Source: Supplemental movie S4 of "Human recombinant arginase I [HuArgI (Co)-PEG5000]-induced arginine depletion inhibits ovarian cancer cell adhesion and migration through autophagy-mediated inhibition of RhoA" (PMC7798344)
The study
The authors treat human ovarian adenocarcinoma cell lines with a pegylated recombinant human arginase I (hArgI), an enzyme that breaks down arginine in the medium, and examine cell movement and adhesion. L-citrulline, a precursor from which cells can make arginine, is used to test whether any effect is due to arginine loss.

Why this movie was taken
It is the random-motility assay in a second cell line, Caov-3. Phase contrast, 20X objective, no fluorescent marker; the views are zoomed and cropped. Five panels side by side, unlabelled; by the caption, left to right: untreated control, L-citrulline alone, hArgI at its IC50 (about 100 pM), hArgI plus L-citrulline, and hArgI at a much higher dose, 10^-8 M. Cells were treated for 72 h before filming, in serum. The caption gives one frame every 2 min for 2 h (the methods say every minute); 60 frames. No clock or scale bar.

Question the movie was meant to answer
How do the shape, movement and condition of Caov-3 cells compare across the five treatments?

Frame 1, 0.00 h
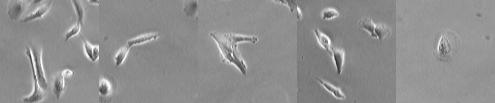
Caov-3 cells crawl by pushing actin-rich protrusions forward, gripping the substrate through integrin adhesions, and pulling up the rear with myosin. Arginine supports this indirectly, as a building block for protein, a nutrient signal to mTORC1, and a source of nitric oxide and polyamines. hArgI splits it into ornithine and urea; cells with ASS1 and ASL can rebuild it from citrulline, so rescue by citrulline would point to arginine loss rather than another effect of the enzyme. After 72 h of treatment, the movie tests an established state, not the onset of starvation.

Control cells are polarized and spindle-shaped, several with long processes, and one has a bright, rounded neighbour or bleb that is poorly attached. With citrulline alone, two elongated cells touch end to end. At the IC50 dose, what looks like one cell, or a tight pair, is stretched between three pointed arms with concave edges, so it is still anchored and under tension. With citrulline added back, cells are compact spindles and teardrops, still polarized. At the high dose, the lone cell has a small, granular body inside a thin, nearly circular skirt, probably flattened lamella without a clear front. Cropping prevents any survival estimate, and one frame cannot show motility.

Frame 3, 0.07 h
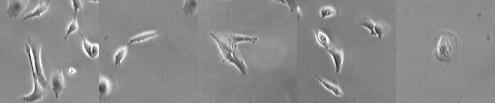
Within four minutes the cells are remodelling contacts and edges more than travelling, since protrusion and myosin-driven retraction act within minutes while net displacement takes longer. The control and both citrulline-treated views slide together by the same small amount, so that shared shift is stage drift. Beyond it, the bright round body in the control parts from its neighbour and comes to rest beside it. It was a loose body, perhaps a dying cell or fragment, rather than a bleb still joined to the cell. The upper spindle narrows to a strand, probably pulling in its process while adhesion holds the far end. With citrulline alone, the end-to-end pair stays joined, but only by a narrowing tip-to-tip contact.

At the IC50 dose the three-armed shape barely changes, which suggests firm anchorage, though four minutes is too short to call it immobile. With citrulline added back, the central pair stays joined as its lower member stretches toward the other. The high-dose cell broadens from a teardrop and its thin margin becomes clearer below, so its edge may still be reshaping. Brightness and sharpness jump in this view at the same time, however, so this argues only weakly against an inert, dead cell.

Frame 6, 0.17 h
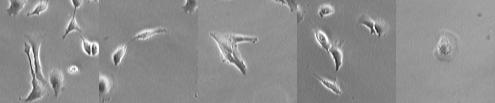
Citrulline-only cells give the clearest crawling so far. The upper cell pushes its far tip outward while its tail thins to a fine thread, which still reaches its neighbour. Front and rear both advance by roughly a fifth of a cell length, as expected when protrusion, adhesion release and myosin contraction are coupled; the thread is the part that has not yet let go.

Control cells mostly remodel. The strand-linked cell spreads into three tethered points, probably under tension from its neighbours, while a cleft sharpens between two rounded cells beside it. They could be recent daughters, but no division was seen.

With citrulline added to hArgI, the lower cell of the pair shortens into a crescent and throws out a ruffled margin beside its partner, so protrusion is active here. The IC50 cell still holds its three-armed shape. The high-dose cell stays in place with a fainter outline, possibly flattening, although focus drift could also explain this.

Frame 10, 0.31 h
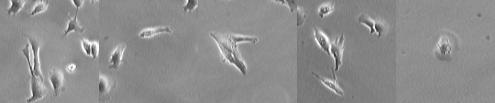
The control cells now show contractile release. The three-pointed cell pulls in its lower process and draws into a compact body, still hanging from the strand above and with short new points on the opposite side, as expected if adhesions fail under myosin tension while the strand holds. Nearby, two long cells lie side by side, and the broad cell at their foot also pulls in its side process.

With citrulline alone, the upper cell keeps advancing the same way, tip and rear together, so its polarity persists. The thread to its neighbour, probably a retraction fibre, grows faint and is no longer clear by 0.31 h. The neighbour's lower end roughens.

With citrulline added to hArgI, the crescent cell lengthens its pointed protrusions alongside its partner. A thin process now stands on the spindle below and runs up past the crescent's lower tip; which cell made it is unclear. Contact is clear; a stable junction is not.

The IC50 cell keeps its three anchors with only slight edge changes. In the high-dose cell, granules rearrange and the skirt persists without translocation, suggesting internal activity but no established front.

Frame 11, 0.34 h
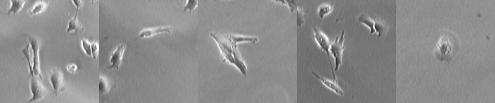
Over two minutes the cells mostly hold their positions, with small edge changes where adhesion and contraction are already unbalanced. In hArgI plus citrulline, the crescent cell's free upper point lengthens slightly while the separate pair nearby stays put, so this is local protrusion, probably actin-driven, and not drift of the field. As the crescent shifts aside, the thin process rising from the spindle is seen to run past it to the crescent's partner, so it joins the partner to the spindle. The nearby pair keeps its sharp cleft and joined lower ends, so neither cell is clearly crawling.

In the control, the cell hanging from the strand becomes more compact as its short points shrink. Those points therefore look more like brief protrusions or retracting remnants than a new front, and continued myosin contraction would explain the rounding.

The citrulline-only cell keeps its elongated axis with little further advance. The IC50 cell keeps all three anchors, and the high-dose cell keeps its skirt without travelling, but two minutes cannot separate slow movement from none.

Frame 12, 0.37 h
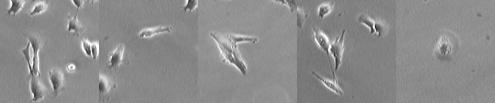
Over these two minutes, the cells mostly hold their positions. A passing haze clears from the control, citrulline-only and hArgI-plus-citrulline views together, so crisper edges there cannot be read as new protrusion or tension.

With citrulline alone, the upper cell's body and far tip stay essentially where they were, while only the thin material at the tip looks different. Its earlier advance has slowed or paused, as happens when crawling cells alternate between extending a front and consolidating adhesions, though two minutes may simply be too short to show a step.

In the control, the hanging cell remains compact on its strand, which still bears the connection, and the loose round body stays close to where it came to rest. With hArgI plus citrulline, the crescent cell keeps its pointed end, and its partner keeps the thin link to the spindle below.

The IC50 cell again keeps its three anchors, and the high-dose cell its skirt. With the other views also quiet, this interval adds no evidence of a treatment difference.

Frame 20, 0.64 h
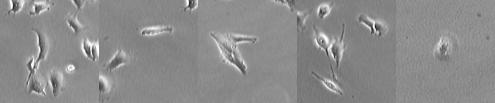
A control cell tears its upper end free from its elongated partner, slow preparation followed by fast recoil. For about a quarter of an hour the two side-by-side cells slim while still joined near both ends, and a thin process lengthens below the left cell. Between 0.61 and 0.64 h the left cell's upper end lets go and it collapses into a small body anchored by that process, while its partner bows into a long arc that still meets it below. This suggests adhesions failing under myosin tension. The cell below them spreads into a broader, pointed base.

With citrulline alone, the lower cell turns from a teardrop into a fan with a broad edge facing the upper cell, probably a new lamellipodium. The upper cell straightens into a rod, its rear drawn in slightly and its tip still paused.

With hArgI plus citrulline, the crescent cell extends its free point further, while the link between its partner and the spindle thins near the partner. The IC50 cell keeps its three anchors and the high-dose cell stays put, now over 38 minutes, strengthening the contrast with the controls, though each is a single cell.

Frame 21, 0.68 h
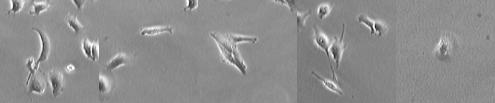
The control cells finish relaxing after the release. The arched cell becomes a thinner, smoother crescent, still meeting its collapsed partner at the lower end, which suggests tension redistributing along a cell held mainly at its two tips. The cell below pulls in the points of its base and rounds up, so that spread was short-lived. The strand holding the compact hanging cell becomes very faint, so it may be thinning, but the cell keeps its place and a loss of the link is not shown.

With citrulline alone, the lower cell's upper corner draws back and its fan becomes a rounded dome without net advance. The broad edge I called a new lamellipodium is therefore still unstable, probably because actin-driven protrusion there has not been secured by adhesions.

The partner in hArgI plus citrulline keeps its thinning link to the spindle. The IC50 and high-dose cells hold their shapes, extending the contrast only slightly.

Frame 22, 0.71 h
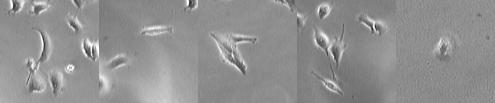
The cells largely hold their shapes over these two minutes, so the control group has settled into a quieter phase after its release. The arched control cell keeps its thin crescent and its lower contact with the collapsed partner, which suggests that the remaining adhesions now balance the tension. The compact cell near the top stays in place below its very faint strand.

A diffuse glow passes over the control, citrulline-only and hArgI-plus-citrulline views at the same time and is strongest with citrulline alone. A change shared by three views comes from the imaging and is not a cell spreading. The lower citrulline-only cell looks slimmer, but the haze makes any further retraction of its unstable edge uncertain. The upper rod stays in place.

With hArgI plus citrulline, the crescent cell keeps its long free point, and its partner's process to the spindle is faint midway. The IC50 cell's three anchors and the high-dose cell's position are unchanged, but with most cells quiet, this interval says little about treatment.

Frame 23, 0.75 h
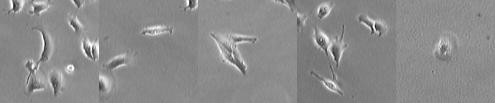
The cells mostly hold their positions, but the passing glow has cleared from all three affected views within two minutes, as expected for an imaging effect. With contrast restored, the lower citrulline-only cell still has a broad body and a faint, pointed upper corner reaching toward the open area. The slimming I suspected at 0.71 h was therefore probably haze hiding a thin margin, although a small new extension cannot be excluded.

In the control, the cell beneath the collapsed one shows a flatter base with a sharp side point again, after rounding at 0.68 h. This fits an edge that repeatedly protrudes and withdraws without securing a lasting front. The arched cell keeps its crescent and lower contact, so its tension still looks balanced.

With hArgI plus citrulline, the crescent cell keeps its long point, while the process between its partner and the spindle stays faint midway, so that link may be weakening. The IC50 cell's anchors are unchanged, and the high-dose cell stays put with its skirt more distinct, possibly from the better contrast.

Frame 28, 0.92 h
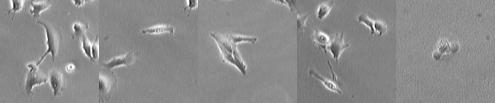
The high-dose cell changes abruptly: its cortex no longer contains the membrane evenly. Two small, smooth bulges appear together on opposite sides at 0.78 h, and both enlarge over about six minutes as the thin skirt fades. These look like blebs, driven by internal pressure where membrane separates from a weakened actin cortex. Ordinary blebs usually retract within a minute or two (PMC4632591); these persist without moving the cell, suggesting injury or early death, though one cell cannot show which pathway.

In the control, the arched cell straightens as its lower contact is drawn into a taut tether and a second point emerges beside it. The hanging cell's strand is clear at 0.78–0.81 h and gone by 0.85 h; the freed cell then moves toward the pair below, touches it by a stalk and rounds up, as expected when tension is lost at one end.

With hArgI plus citrulline, the partner draws in its lower end, buds small knobs along that side and rounds up. From 0.78 h a gap separates it from its process, which stays upright on the spindle like a retraction fibre. The crescent cell withdraws its long point and broadens. The IC50 cell still holds its three anchors.

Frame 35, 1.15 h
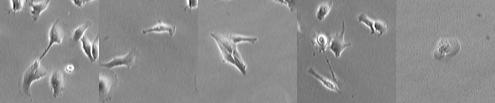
A control cell shortens by letting go of one anchor after another. The arched cell's upper tip slides inward from 0.92 to 1.08 h, then its second lower point withdraws by 1.15 h, leaving a compact body. The tether to the cells below lasts throughout, so it probably bears tension while myosin contracts the body and weaker adhesions fail. At its far end, the collapsed cell and the one beneath now appear as one smooth, broad form, so I can no longer separate them.

The high-dose cell's bulges do not retract. They broaden, the larger into a cap along one side, and begin to run together around the granular body, with two lobes still visible at 1.15 h. Bulges that widen for over twenty minutes fit swelling under a cortex that is not reforming, though respreading membrane cannot be excluded.

With hArgI plus citrulline, the crescent cell re-extends its point, showing reversible protrusion, while its partner stays round and starts to rejoin the process left standing on the spindle. Citrulline-only cells reshape: the upper rod bows and the lower lengthens. The IC50 cell keeps its three anchors, and only its interior changes, as a cleft slowly lengthens from its inner angle.

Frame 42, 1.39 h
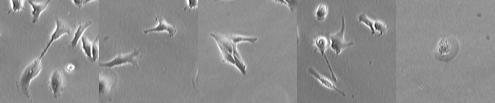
A control cell shifts from shortening to crawling: the cell left compact at 1.15 h spreads on the side away from its tether. Its body flattens into a fan with two drawn-out corners, the side corner lengthening steadily throughout, while the tether remains attached to the cells below. This suggests a new actin-driven front, with the tether now acting as a trailing tail. The broad form at its far end draws in its side flap and becomes smoother and slimmer, and the formerly hanging cell, rounded since it lost its strand, stretches into a narrow spindle, so that rounding was reversible.

With citrulline alone, the upper cell raises a new point from its back and the lower one extends its tip, so both keep reshaping.

With hArgI plus citrulline, the rounded partner and its process are again continuous by 1.19 h, and the spindle below sends out a thin new process at its far end.

The IC50 cell holds its anchors. In the high-dose cell the two lobes merge into one nearly circular rim around off-centre granules, without a front; this fits swelling, or possibly respreading.

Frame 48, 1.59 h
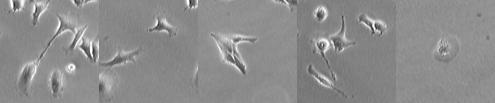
The control cell's new front keeps advancing until it reaches a neighbour. Its side corner extends steadily toward the nearby spindle while the web behind it fills in, and by 1.56–1.59 h the two edges appear to touch, as expected if actin-driven protrusion is now being secured by adhesions. Touching does not show that a junction has formed. The tether lengthens, thins and looks slightly beaded but holds, while the broad cell at its far end draws back slightly. That fits a trailing tail stretched between two cells, though the tail has not been released, so this is still more spreading than whole-cell travel.

With citrulline alone, the upper cell pulls in its side process and becomes a compact star, so its early polarity is lost. With hArgI plus citrulline, the rounded cell stays bright and round with small points, and a second cell near it has also rounded, from oval to nearly circular. The first cell's process still ends beside the spindle, which is beginning to slide away from it as its far process lengthens. The crescent cell lengthens its side arm.

The IC50 cell keeps its three anchors. The high-dose cell keeps its circular rim without further swelling or a front, so respreading and injury remain unresolved.

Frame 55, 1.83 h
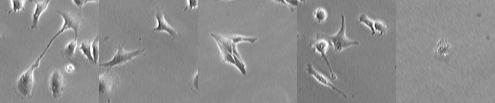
The high-dose cell loses its circular rim abruptly: the rim is faint but intact at 1.69 h and gone two minutes later, leaving only the granular body, which does not move or spread again afterwards. This fits a swollen membrane that ruptured or collapsed, so I now favour injury, probably death, over respreading. Rapid retraction cannot be excluded, and phase contrast alone cannot show lysis or its pathway.

In the control, the spindle touched by the advancing fan pulls in its upper end and shortens into a compact body, mostly between 1.69 and 1.76 h. A thin, curved arm still joins the two cells, so their contact probably bears load, though which cell made the arm is unclear. The long tether also holds.

With citrulline alone, the upper cell loses side points while the lower extends its tip slightly. With hArgI plus citrulline, the spindle moves clear of the rounded cell's process, whose foot stays behind as a small knob, so that contact has ended by release at the spindle. The rounded cell stays bright, so it has not clearly respread, while the crescent cell flattens into a four-pointed star. The IC50 cell keeps its three anchors.

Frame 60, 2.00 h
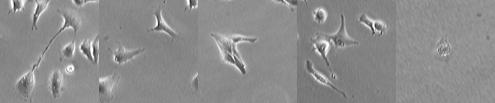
The lower citrulline-only cell releases its rear, in the same slow-then-fast pattern as the control release at 0.64 h. Its tapered tail shortens gradually until 1.93 h, then by 1.97 h snaps into a blunt, bright, irregular end while the opposite tip stays put. The likely cause is trailing adhesions failing under myosin tension, with slack membrane bunching at the freed end. The upper cell sends out a thin new process, and another cell spreads a broad edge into view.

With hArgI plus citrulline, the rounded cell puts out several points and elongates but remains bright, so respreading may be starting and is not complete. Its process thickens and shortens, drawing away from the knob left beside the spindle, while the second rounded cell stays round.

The control tether holds and draws its lower cell into a point. The IC50 cell ends with the three anchors it began with, its interior rearranged but its edges nearly unchanged. The high-dose cell remains a granular body without a front, slightly rounder, so death is still likely but unproven. With one main cell or tight pair in each hArgI-only view, the contrast between treatments is suggestive only.

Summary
Caov-3 cells move by coupling actin-driven protrusion to integrin adhesion and myosin contraction. Arginine supports this indirectly, through protein synthesis, mTORC1 signalling, nitric oxide and polyamines. After 72 h of treatment, the movie shows an established state.

Control cells remodel throughout. Two side-by-side cells come apart along most of their length at 0.64 h, one recoiling and the other bowing into an arc. The arched cell shortens by 1.15 h, then spreads a fan while a long tether still holds it to the cells below at 2.00 h. Citrulline-only cells crawl early (0.07–0.31 h), change polarity, and one releases its tail near 1.97 h. With hArgI plus citrulline, cells extend and withdraw points, and a thin link between two cells breaks at 0.78 h, re-forms by 1.19 h and ends when the spindle moves away. One cell rounds by about 0.95 h and a second by 1.59 h; the first is only beginning to elongate at 2.00 h. The single IC50 cell, or tight pair, keeps the same three anchors for two hours. The high-dose cell puts out two bulges at 0.78 h, which widen and merge into a circular rim by about 1.3 h. The rim vanishes between 1.69 and 1.73 h, leaving a granular body that is probably dead.

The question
The movie answers this partly. Control, citrulline-only and hArgI-plus-citrulline cells are polarized and keep changing shape; whole-cell travel is modest, and some rescued neighbours stay put. The IC50 cell is spread but nearly unchanged: its outline overlaps itself by 0.95 on average after 20 min, against 0.72 in the control, 0.73 with citrulline and 0.79 with rescue. The companion SKOV3 movie agrees, with a narrow, nearly still hArgI cell beside ruffling control and rescued cells. The high-dose cell never forms a front and deteriorates (0.92, 1.15, 1.73 h). Activity with added citrulline fits rescue through arginine resynthesis, so arginine loss is the likely cause, although resynthesis was not measured. In glioblastoma cells, arginine deprivation likewise reduces lamellipodia, motility and β-actin arginylation (PMC4282698). However, each hArgI-only view centres on one cell or tight pair, and cropping prevents survival estimates. These two views also share neither the stage shift nor the brightness flicker of the other three, so they were probably filmed in a separate run.

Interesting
The IC50 cell stays spread with almost no edge activity, while a cleft slowly lengthens inside it. Its adhesions may turn over too slowly, or it may have died in place; the internal change leans slightly against complete inertness. The stillness is clear; its cause is not. Photobleaching of labelled actin and paxillin, with a viability dye and late citrulline addition, would separate these.

The high-dose cell's bulges widen and merge into a rim that later vanishes. Failing cortex-membrane attachment followed by swelling and rupture would explain this. In other cells, swelling triggers clustering of NINJ1, a protein that permeabilizes dying membranes (PMC10657445). I am moderately confident of injury but not of its pathway. Imaging annexin V, propidium iodide and a membrane marker, with caspase inhibition and NINJ1 loss, would test it.

Two rescued cells round up without visible division. HeLa cells leave retraction fibres and follow a similar actomyosin path when they round for mitosis or after partial loss of adhesion (PMC10165398), so phase contrast cannot tell these apart. A histone reporter alongside an adhesion marker would decide, and counting such events in every treatment would show whether incomplete rescue contributes.

